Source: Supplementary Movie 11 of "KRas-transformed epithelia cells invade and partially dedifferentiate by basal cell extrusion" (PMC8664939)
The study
The authors express the oncogene KRas V12 in scattered cells of the outer epidermal layer of transparent, living zebrafish embryos, using the krt4 promoter, and follow individual cells by time-lapse microscopy. EGFP-CAAX is the control construct in the study. In some experiments p53 is also knocked down with a morpholino; the text discusses this movie among the KRas V12/p53 morpholino embryos.

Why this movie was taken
It follows KRas V12 cells over time in a reporter line that labels nuclei. Green is EGFP, marking cells that express the KRas V12 construct (the legend does not say whether EGFP is fused to KRas or made as a separate protein). Magenta is h2afva-mCherry, a histone label showing the nuclei of cells whether or not they are green. Single panel, 21 frames, 172 by 127 pixels. The related figure says its movies run between 24 and 48 hours post-fertilisation; no clock or scale bar is visible in the frames supplied, and the frame interval of this file is not known.

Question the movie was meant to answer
What do the green cells and their nuclei do over the recording, compared with the cells around them?

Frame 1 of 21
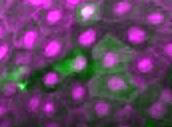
The tissue is the embryonic zebrafish epidermis, about a day old and two cells thick: a thin outer sheet of broad, tightly joined polygonal cells (the periderm) over a basal layer. The outer sheet seals the embryo, so any cell that divides, dies or leaves must do so without opening a gap. The krt4 promoter drives KRas V12 in scattered outer cells. This mutant Ras stays GTP-bound, which in other systems over-activates growth signalling and can push cells to divide, stall or be extruded by normal neighbours. p53, probably knocked down here, would normally restrain damaged or over-driven cells.

At the start, EGFP-positive material takes two forms. Two adjacent cells are broad and polygonal with even, weak EGFP and one rounded nucleus each, as expected of intact periderm. Brighter, irregular bodies lie beside them. One angular body overlaps the nucleus of an elongated neighbour whose own cytoplasm is no richer in EGFP than that of unlabelled cells, so the body probably lies over or under it. Another surrounds a nucleus farther out; that nucleus looks very bright because EGFP and histone signals add, but its histone signal is normal in size and strength, so its chromatin is not visibly condensed. A smear and a compact granular speck sit near the elongated cell's far tip. EGFP-negative nuclei are mostly smooth ovals, consistent with interphase, and may include basal cells. I see no clear mitotic figure.

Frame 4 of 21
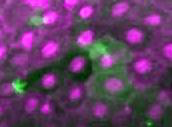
Some EGFP-positive cells or cell fragments are travelling through the skin while the epithelium around them holds its place. The angular body leaves the elongated cell's nucleus, passes between that cell and the paired polygonal cells by the second frame, then overlaps the upper cell of the pair and pushes a thin process past that cell's border toward the next nucleus. A second body seems to travel the same way: the smear near the elongated cell's tip draws out into a long strand, then rounds up beside nuclei farther out, though the gaps between frames make its identity less certain. The body around the outer nucleus has also gone, leaving that nucleus in place and ordinary.

Such crawling suggests cells without fixed junctions. They may be KRas V12 cells that left the sheet, or phagocytes carrying EGFP debris; a single plane cannot say whether they lie above or below it. I cannot assign them a nucleus of their own, since the nuclei they overlapped stay behind and no histone signal travels with them. The polygonal pair stays flat and single-nucleated, the compact granular body at the elongated cell's tip spreads slightly without leaving, and nothing visibly divides.

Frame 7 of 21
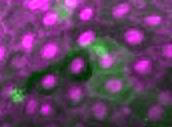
The EGFP body on the upper pair cell now reaches beyond its host, which shows that it is not simply part of that cell. Its bright core stays over the upper cell, but a thin process runs past the cell's border, between the elongated neighbour and the next nucleus. A paler mass appears at the end of this process, beside that nucleus, and in the following frame it draws out into a broad strand still continuous with the core; then it separates and rounds up farther out between resident nuclei. Either the body extended a lobe that broke free, or a second motile cell touched it in passing. The pale body last seen at the upper left had meanwhile reached the edge of the field, so the strand is probably not that body. Stretching followed by rounding suggests active crawling, by a phagocyte carrying EGFP or a detached KRas V12 cell.

The compact granular body dims and tightens, then spreads again while sliding slowly away from the elongated cell's tip, by nearly one nuclear width. Its granularity would fit a fragmenting cell or engulfed debris, but focus may contribute.

Both pair cells keep one interphase-like nucleus, and neighbouring nuclei hold position. No division or extrusion is visible.

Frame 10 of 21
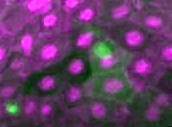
The mobile EGFP bodies keep changing position and shape while the epithelium around them stays put. The granular body continues to slide away from the elongated cell's tip and draws into a compact, brighter ball. Its gathering back together weakens the idea that its granularity meant fragmentation.

The pale body stretches into two lobes between resident nuclei, then is gone from there as a pale streak appears beside the polygonal pair. That is probably the same body arriving, and elongation before displacement fits crawling.

On the upper pair cell, the bright body withdraws the process it had extended past the cell's border and rounds into a dense mass against the nucleus. Retraction followed by rounding is what a motile cell does when it pauses, so a phagocyte or detached KRas V12 cell resting there seems likelier than EGFP gathered within the host, though one plane cannot separate them.

Both pair nuclei remain single and uncondensed, and the sheet shows no division or extrusion, so nothing here yet shows KRas V12 driving proliferation.

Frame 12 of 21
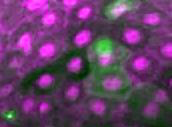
The pale EGFP body is still migrating through the skin, while the bright mass on the upper pair cell stays where it rounded up. The pale body leaves the edge of the pair, rounds up in the space between resident nuclei, and by the current frame envelops the nucleus farther out. That nucleus was already there without EGFP, so this is probably a cell passing over or under it, not a resident cell switching on the construct. Its switching between stretched and rounded forms fits amoeboid crawling, as in a macrophage, but no marker here identifies it.

The bright mass becomes rounder and more even, staying pressed against the upper pair nucleus. That nucleus is smaller than its partner's, about three quarters of its area, but it was already so before the mass rounded up against it, so the mass is not visibly indenting or shrinking it. An engulfed body, a docked phagocyte or gathered host EGFP all remain possible. The granular body contracts around one bright spot and edges away from its neighbours.

Both pair cells remain in the sheet with single, uncondensed nuclei, and none divides.

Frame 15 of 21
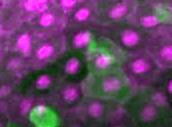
The bright mass on the upper pair cell, after resting there for several frames, is moving again: it tilts, splits into two connected-looking lobes, then stretches into a strand from that cell's nucleus toward the neighbouring nucleus, past the host's border. A crawling cell that paused on its host, perhaps a phagocyte, now seems likelier than EGFP gathered inside it. The host nucleus keeps the same size and smooth outline as when the mass lay against it, so the contact left no visible mark.

The pale body leaves the nucleus it enveloped, which is EGFP-negative again, and passes the next nucleus outward, confirming that it only overlay a resident cell. It has crossed about eight nuclear widths in six frames, while resident nuclei barely shifted relative to one another.

At the lower left, a large, strongly labelled round cell appears within one frame, overlapping a small, compact nucleus already present. That is too abrupt for new expression, so it probably moved in laterally or from another depth; the nucleus need not be its own. The granular body completes its steady slide and leaves at the edge of the field.

The pair cells stay in the epithelium, undivided.

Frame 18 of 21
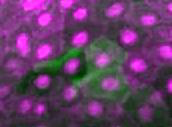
The crawling EGFP body leaves the upper pair cell, and similar material then spreads around the elongated neighbour. The strand first thins and divides: one piece lingers beside the adjacent nucleus, the other lies on the far side of the upper pair nucleus. In the next frame a thin strand lies along the elongated cell's upper edge while a bright band follows the border between the pair cells and curves under the elongated cell's nucleus. By the current frame the upper strand has lengthened and the lower one still runs along the pair border, its tip reaching a small nucleus below. This is probably one or more motile cells threading along cell borders, perhaps phagocytes. New expression in the elongated cell is unlikely, because the signal is patchy, shifts each frame and crosses its outline, while the uncovered cytoplasm stays at background.

The large round cell at the lower left disappears in one frame, while the compact nucleus beside it remains, EGFP-negative. That nucleus therefore belonged to a resident cell; the visitor was probably a loose or migrating cell passing through the imaged layer, although its origin is unknown.

Both KRas V12 pair cells stay flat and anchored, with single interphase-like nuclei. The uncovered upper one shows no visible damage from its long contact with the body.

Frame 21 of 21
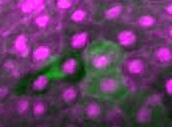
The motile EGFP material keeps working around the elongated cell to the end, reshaping every frame while the resident cells hold their places. The strand on that cell's upper edge slides outward; in the next frame two separate patches flank its nucleus, one spilling back onto the upper pair cell and the other toward a small nucleus below. Finally a bright two-lobed body lies between the territory's two nuclei, and a fainter streak remains over the upper pair cell. Separate patches suggest either several crawling cells or one with lobes out of plane; phagocytes remain a guess.

The elongated cell itself does not visibly express the construct: wherever the visitors leave it bare, its EGFP is no higher than in unlabelled neighbours. It only stands out because its histone-channel background is low, which also makes overlying bodies look more vivid, so my "pale" and "bright" bodies may not be different kinds. The motile bodies are therefore gathering as readily around an EGFP-negative cell as on a labelled one.

The KRas V12 pair ends as it began: flat, in the sheet, each with one uncondensed nucleus. No division, death or extrusion was visible in them, although this short, single-plane view cannot exclude later effects.

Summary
The embryonic epidermis is a sealed outer sheet over a basal layer, and scattered outer cells express KRas V12. The frame interval is unknown, so times are frame numbers. Throughout frames 1–21, two neighbouring EGFP-positive cells stay flat and polygonal within the sheet, each with one uncondensed nucleus; a third, much dimmer cell beside the lower one also stays put. Resident nuclei keep their arrangement, wandering less than a quarter of a nuclear width apart from a slow drift of the whole field. Over this stable tissue, brighter EGFP bodies move and change shape. One leaves the EGFP-negative elongated neighbour by frame 3, settles on the upper pair cell with a process reaching past its border (frames 4–8), rounds into a ball (frames 9–12), stretches into a strand by frame 15, and leaves by frame 18. Similar material surrounds the elongated cell in frames 17–21. A pale body separates from that process by frame 7 and travels along the outer nuclei until frame 15, about eight nuclear widths in its last six frames, provided the tracking is right. A granular body slides steadily off the field (frames 5–15). A large round cell is seen only in frame 15. The bodies behave like motile cells: KRas V12 cells that left the sheet earlier, or phagocytes carrying EGFP.

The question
Partly answered. The EGFP-positive polygonal cells behave like their neighbours: they stay in place and keep single, interphase-like nuclei, with no visible division, death or extrusion (frames 1, 7, 12, 15, 21). The brighter EGFP bodies differ sharply, since they relocate and reshape while resident nuclei hold still (frames 1–21). No mobile body carries a visible nucleus; nuclei they covered in frames 1, 12 and 15 stayed behind. If these bodies are KRas V12 cells, some have become migratory, as is known for KRas V12 cells that leave this epidermis basally when p53 is knocked down (PMC9618776), but this movie shows neither their departure from the sheet nor their identity. Without a control or depth information, it cannot attribute the motility to KRas V12 or p53 loss.

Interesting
First, the mobile bodies show no moving histone signal even where they lie clear of resident nuclei (frames 7, 11, 12, 21), although a nucleus as bright as its neighbours would be obvious there. They could be anucleate fragments, or cells whose nuclei are out of plane or weakly labelled. Confidence that they truly lack nuclei is low; confocal stacks with a DNA dye would test it.

Second, mobile bodies linger on the upper pair cell. In other zebrafish work, neutrophils and macrophages are drawn to Ras-transformed skin cells, keep contact for long periods and engulf them (PMC3001901, PMC4221567), so this may be surveillance. Confidence is low, because the bodies also occupy the EGFP-negative elongated cell at both ends of the movie. Macrophage and neutrophil reporters, with contact times compared against EGFP-CAAX embryos, would test it.

Third, the elongated territory, recognisable by its low histone-channel background and not by EGFP, appears to border or surround two nuclei (frames 7, 12, 21). It could be one binucleate cell or two adjacent cells. Confidence is low; since it has no detectable EGFP, nothing links it to KRas V12. A membrane or junction marker and earlier lineage imaging would decide.

